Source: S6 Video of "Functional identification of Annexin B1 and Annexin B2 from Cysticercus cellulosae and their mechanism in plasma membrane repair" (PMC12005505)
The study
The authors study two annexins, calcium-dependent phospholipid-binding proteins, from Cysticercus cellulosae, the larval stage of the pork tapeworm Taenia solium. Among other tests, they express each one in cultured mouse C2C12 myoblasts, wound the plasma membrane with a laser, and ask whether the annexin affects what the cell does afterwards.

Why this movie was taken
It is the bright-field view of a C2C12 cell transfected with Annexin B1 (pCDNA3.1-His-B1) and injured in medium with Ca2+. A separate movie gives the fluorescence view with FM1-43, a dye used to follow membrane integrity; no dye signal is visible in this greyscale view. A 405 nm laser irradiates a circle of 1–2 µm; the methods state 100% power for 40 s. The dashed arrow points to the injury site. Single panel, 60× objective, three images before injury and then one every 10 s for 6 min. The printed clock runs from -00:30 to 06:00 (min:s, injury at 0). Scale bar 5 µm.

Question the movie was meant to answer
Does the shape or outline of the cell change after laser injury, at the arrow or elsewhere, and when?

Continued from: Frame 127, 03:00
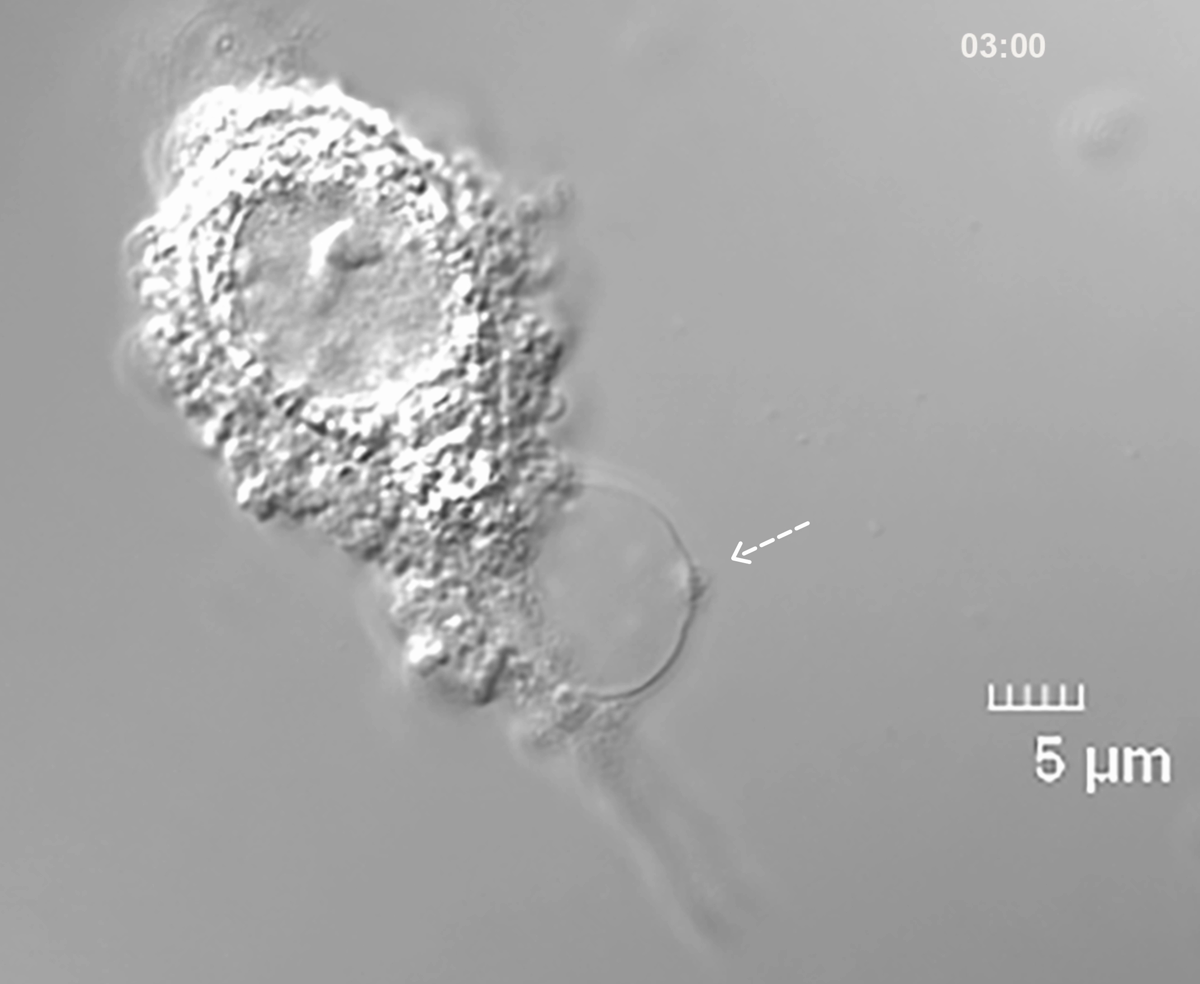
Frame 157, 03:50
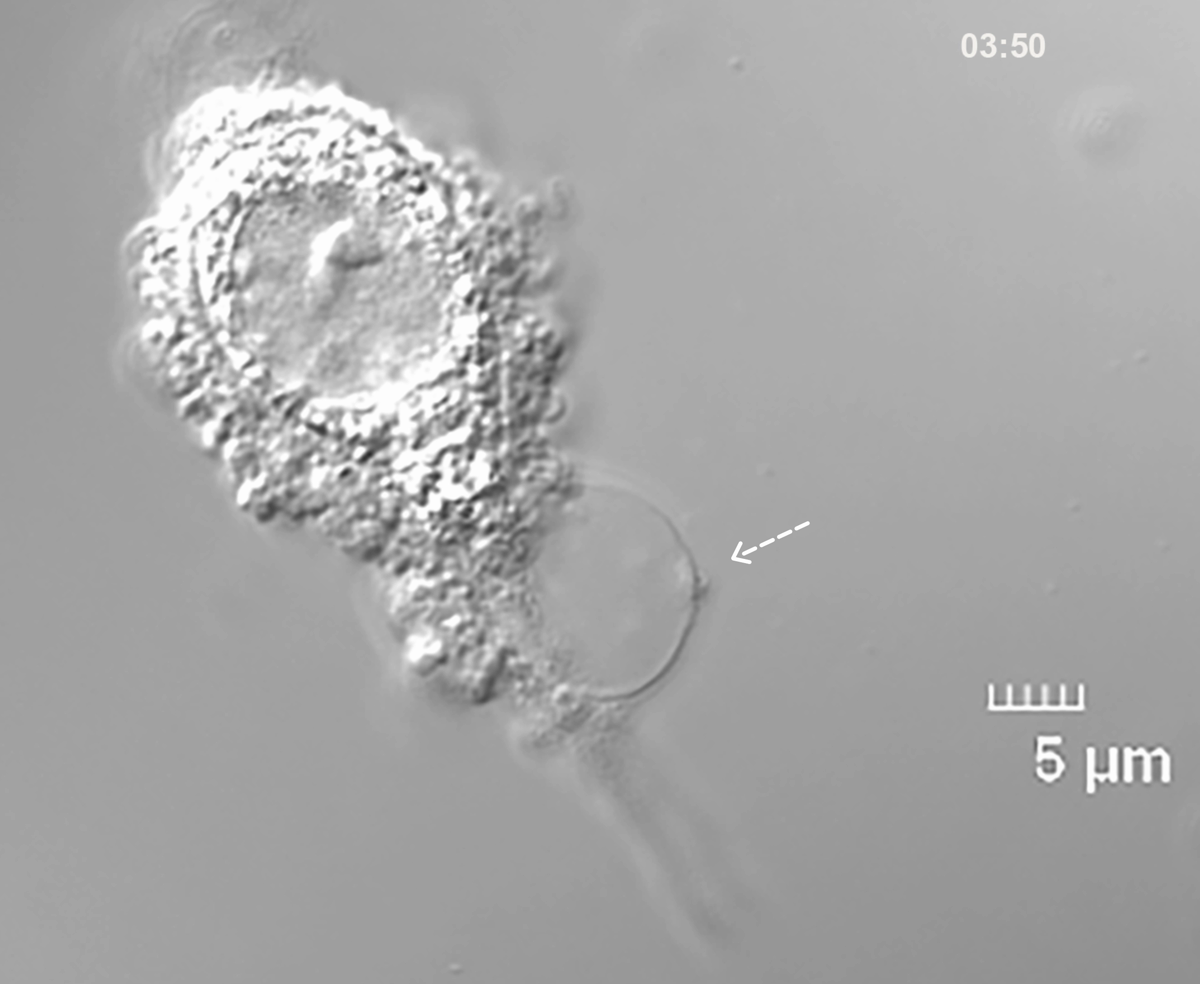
The injured bleb continues its slow refilling, and its membrane may be recovering a little tension around the wound. The exposed margin moves out by about another 0.1 µm over these 50 s, making roughly 0.2 to 0.3 µm since its smallest size at 02:20. The movement is consistent from image to image and occurs on both sides of the wound, so it is unlikely to be only the tag tilting. The edge on either side of the nub follows a smoother, rounder arc, and the shallow dent beyond it has largely evened out, leaving a small tag that projects outward.

Slack membrane being drawn tight by returning fluid would look like this. A plugged hole would help pressure recover, but a leaky bleb swelling osmotically could also do it, so this shows neither resealing nor annexin action.

The bleb at the nuclear end grows more slowly, by about 0.1 µm, and still holds its wandering granule. The projection beside the nucleus has become shorter and rounder at its end, so its membrane is probably beading into a bulb. The bleb's base, the nucleus and the granular cytoplasm hold steady, with no whole-cell swelling or contraction.

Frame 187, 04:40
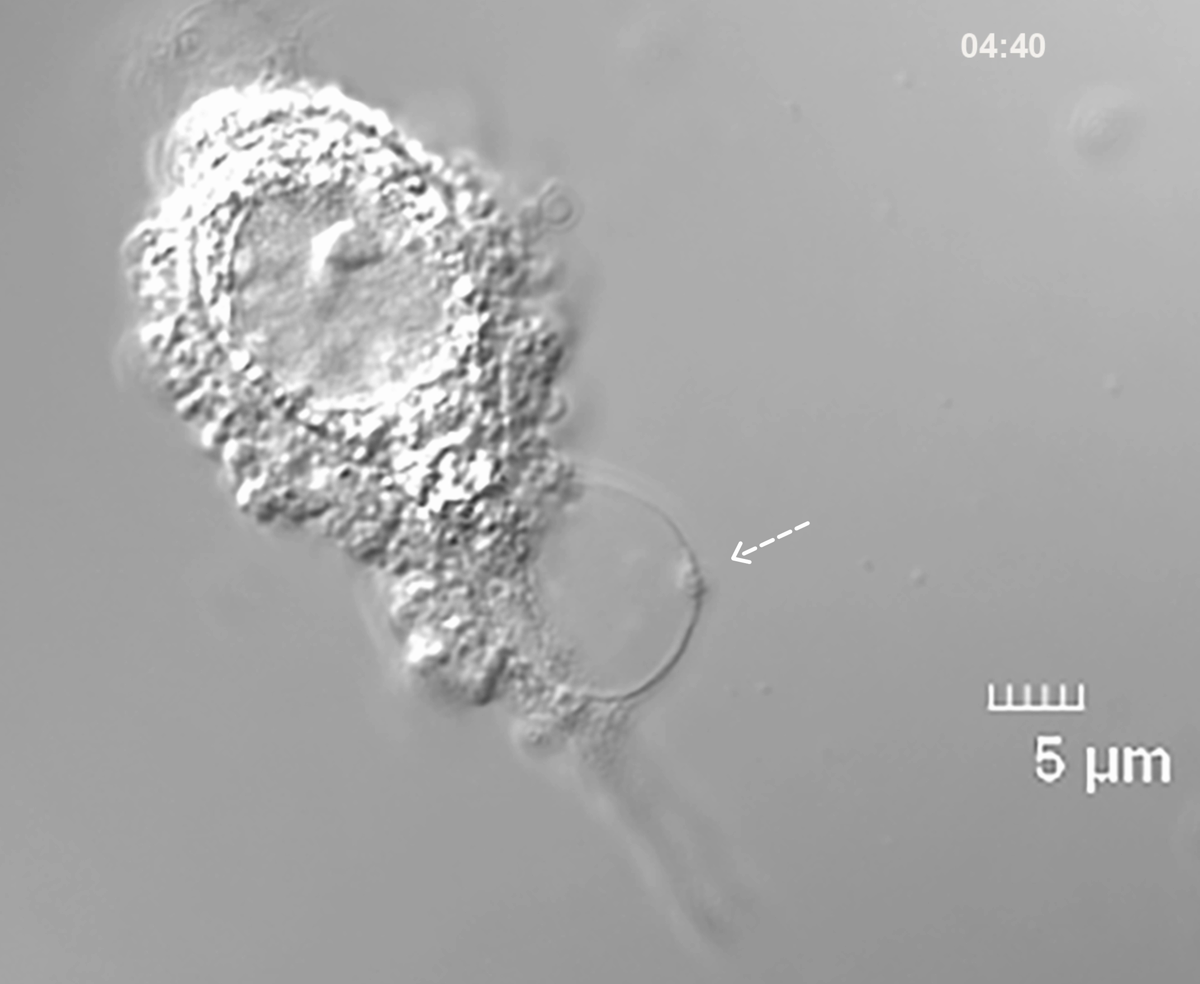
The injured bleb keeps refilling: its exposed margin moves out by another 0.1 µm or so in these 50 s and nears the size it had just after injury. The slow, steady trend supports a real return of fluid into a slack bleb. The membrane at the arrow is still roughened over about 1–2 µm around the nub, so that patch of damaged membrane stays crumpled or loosely attached while the rest of the bleb rounds up. A stable annexin-rich cap could lie beneath it, but nothing here shows one.

On the same flank, level with the nucleus, the projection has rounded further into a clear-centred ball about 2 µm across. It has been broadening near its tip since the injury images, so it is probably the same membrane swelling into a small bleb or vesicle as its internal actin is lost, although movement through the focal plane may make the ring look more complete.

The bleb at the nuclear end has grown by about another 0.2 µm, with the loose granule still beneath its membrane. The nucleus and cell body keep their size, with only small jostling among packed granules. Membrane is therefore still changing at several places while the cell body stays still.

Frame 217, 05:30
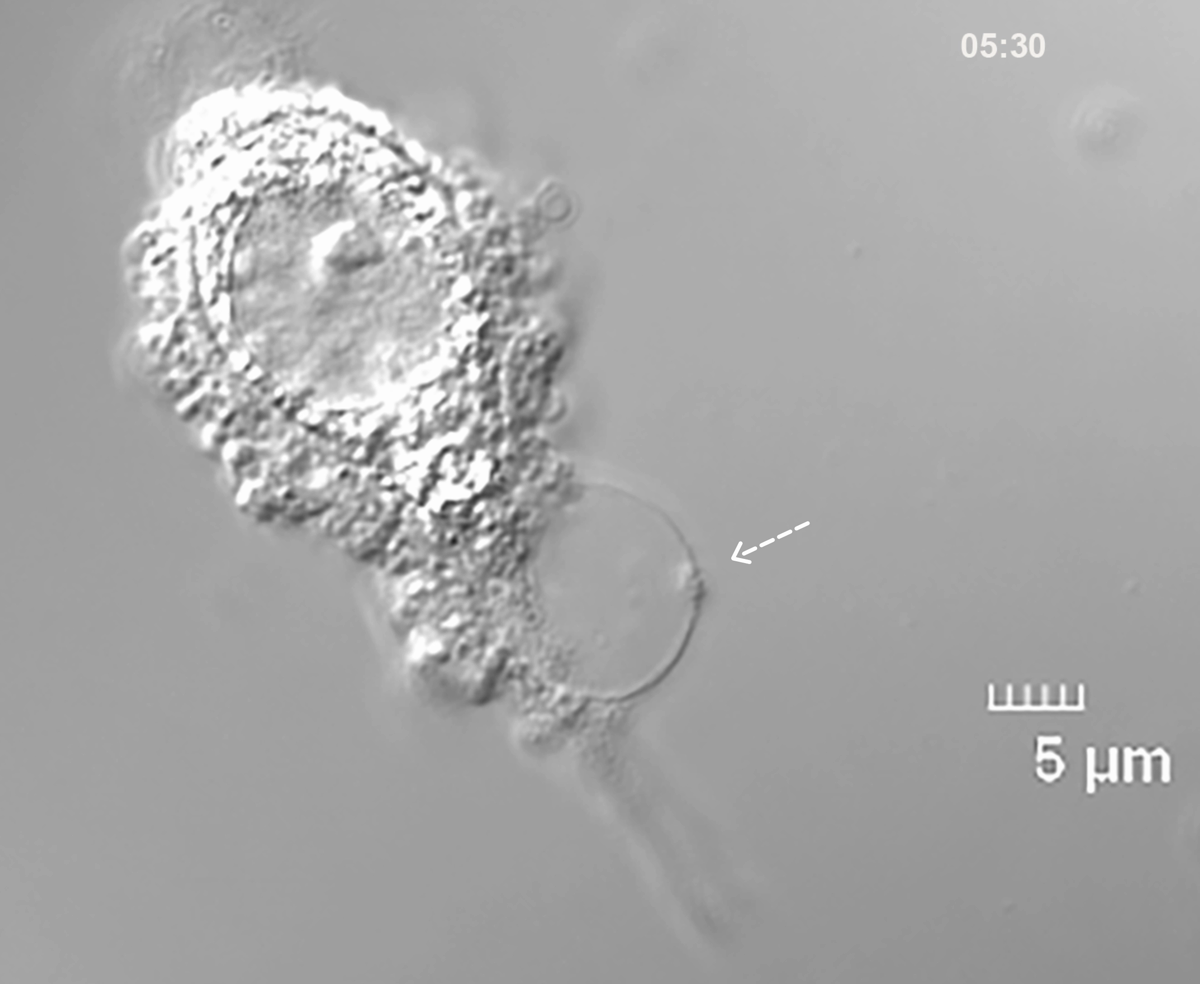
Both blebs stop enlarging, so the cell settles into a new shape about five minutes after injury. The injured bleb gains less than 0.1 µm more and levels off by about 05:10, close to the size it had just after the laser. The bleb at the nuclear end advances by just over 0.1 µm and halts near 05:20. Pressure and membrane tension are probably balanced in each. At the wound, a stable patch would explain that, but so would a hole that stays open with nothing left to drive fluid across it; steady shape cannot separate the two. The small tag at the arrow keeps its form and place.

The loose granule in the nuclear-end bleb changes position by a few micrometres between images, sometimes coming right up to the curved membrane but not crossing it. Such confined, directionless movement fits diffusion inside fluid enclosed by that membrane, and is not evidence of transport toward the wound.

The nuclear outline and nucleolus keep their size, and the fine texture of the nucleus only flickers, so there is no sign of the nucleus swelling or condensing. The packed granules barely shift, so the cell body does not share the freedom of movement seen inside the bleb.

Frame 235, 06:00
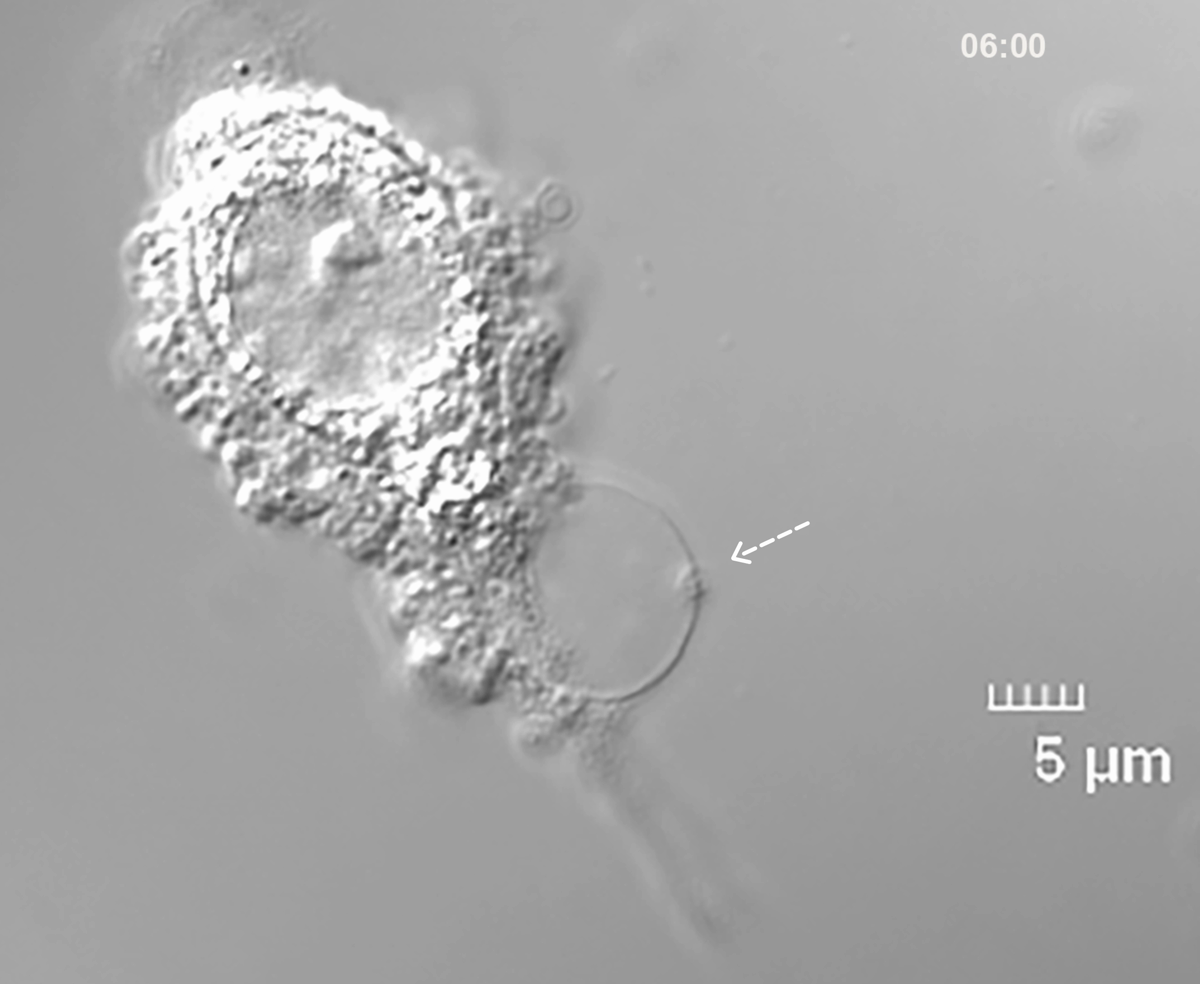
The cell ends the recording in the shape it reached at about 05:20, with no late bursting, retraction or new bleb. The injured bleb keeps its outline, base and clear, weakly contrasted interior, and the tag at the arrow stays attached. The bleb at the nuclear end has stopped advancing. The nucleus and packed granules do not visibly change size or arrangement.

Inside the nuclear-end bleb, the loose granule moves about 2.5 µm in the first 10 s, then about 2 µm and 1 µm in the next two steps, in different directions and with changing focus. It has stayed within this small space while specks in the medium come and go, which favours a vesicle or granule diffusing in the bleb's fluid over one resting outside the cell.

Over six minutes, then, the abrupt change came with the injury, at a bleb that existed beforehand, followed by slight shrinkage and slow refilling. A second bleb grew slowly at the far end, and a projection rounded up beside the nucleus. The cell tolerated the wound mechanically; whether it resealed, and whether Annexin B1 helped, needs FM1-43 and a control cell without it.

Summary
A myoblast's plasma membrane keeps Ca2+ out and holds a pressurised cytosol. Where it lifts off the actin cortex, fluid inflates it into a bleb. This cell already carried a bleb about 13 µm long, nearly steady from -00:30 to -00:10, and the laser struck its outer edge. By 00:00 its membrane had kinked, its interior had lost about half its optical contrast, and it had become rounder and about 1.3 µm shorter, while the narrow end of the cell rounded into a lobe drawn about 1 µm toward it. The bleb then drew in by 0.2 to 0.3 µm, was smallest near 02:20, and refilled by about 0.3 to 0.4 µm until 05:10. A wavering tag stayed at the wound. At the nuclear end, a faint second bleb grew by more than 1 µm until about 05:20. The nucleus and cell body kept their size.

The likely chain is membrane damage, Ca2+ entry, exchange of the bleb's contents with the medium, then slow swelling until pressure and tension balance. Annexins could clump or fold the damaged membrane, but neither Ca2+ nor Annexin B1 is visible here.

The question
Yes, the outline changes, both at the arrow and elsewhere. The abrupt change falls between -00:10 and 00:00: the injured bleb rounds, shortens and kinks, and the narrow end becomes more lobed. Slower changes follow: slight shrinkage to about 02:20, refilling to 05:10, growth of the nuclear-end bleb to 05:20, and rounding of a projection beside the nucleus. The injured bleb predates the laser, and the nuclear-end bleb was probably growing already.

The timing and place are fairly clear, but the cause only partly, because the irradiation lasts 40 s and this is one cell. In the matching movie of an ordinary cell with Ca2+, a bleb that existed before injury also loses contrast at 00:00 and survives, and large blebs grow elsewhere, so neither response needs Annexin B1. The FM1-43 movie that appears to show this same cell loses nearly all granule signal at 00:00, probably by bleaching. The signal then regains its starting level near 03:30 and is about three times higher, still rising, at 06:00. This gives no clear sign of resealing.

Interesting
The bleb's contrast falls with the injury and keeps fading until about 02:00, while out-of-focus parts of the scene keep the same blur. Leakage or dilution of its contents is therefore more likely than a focus change, and favours an early open hole. Moderate to high confidence. Test with quantitative phase imaging and cytosolic GFP.

A granule leaves the cell's edge at about 01:50 to 02:00 and wanders beneath the growing membrane at the nuclear end until 06:00, while packed granules barely shift. That membrane probably encloses a second, fluid-filled bleb. Moderate to high confidence; whether the wound speeds its growth is open. Test with a longer recording before injury and three-dimensional membrane imaging.

A projection beside the nucleus broadens at its tip by 00:00 and is a round, clear-centred body about 2 µm across by 04:40. It may be beading as its actin is lost. Moderate confidence that it is one structure, low for the cause. Test with z-stacks, membrane and actin labels, and uninjured cells.

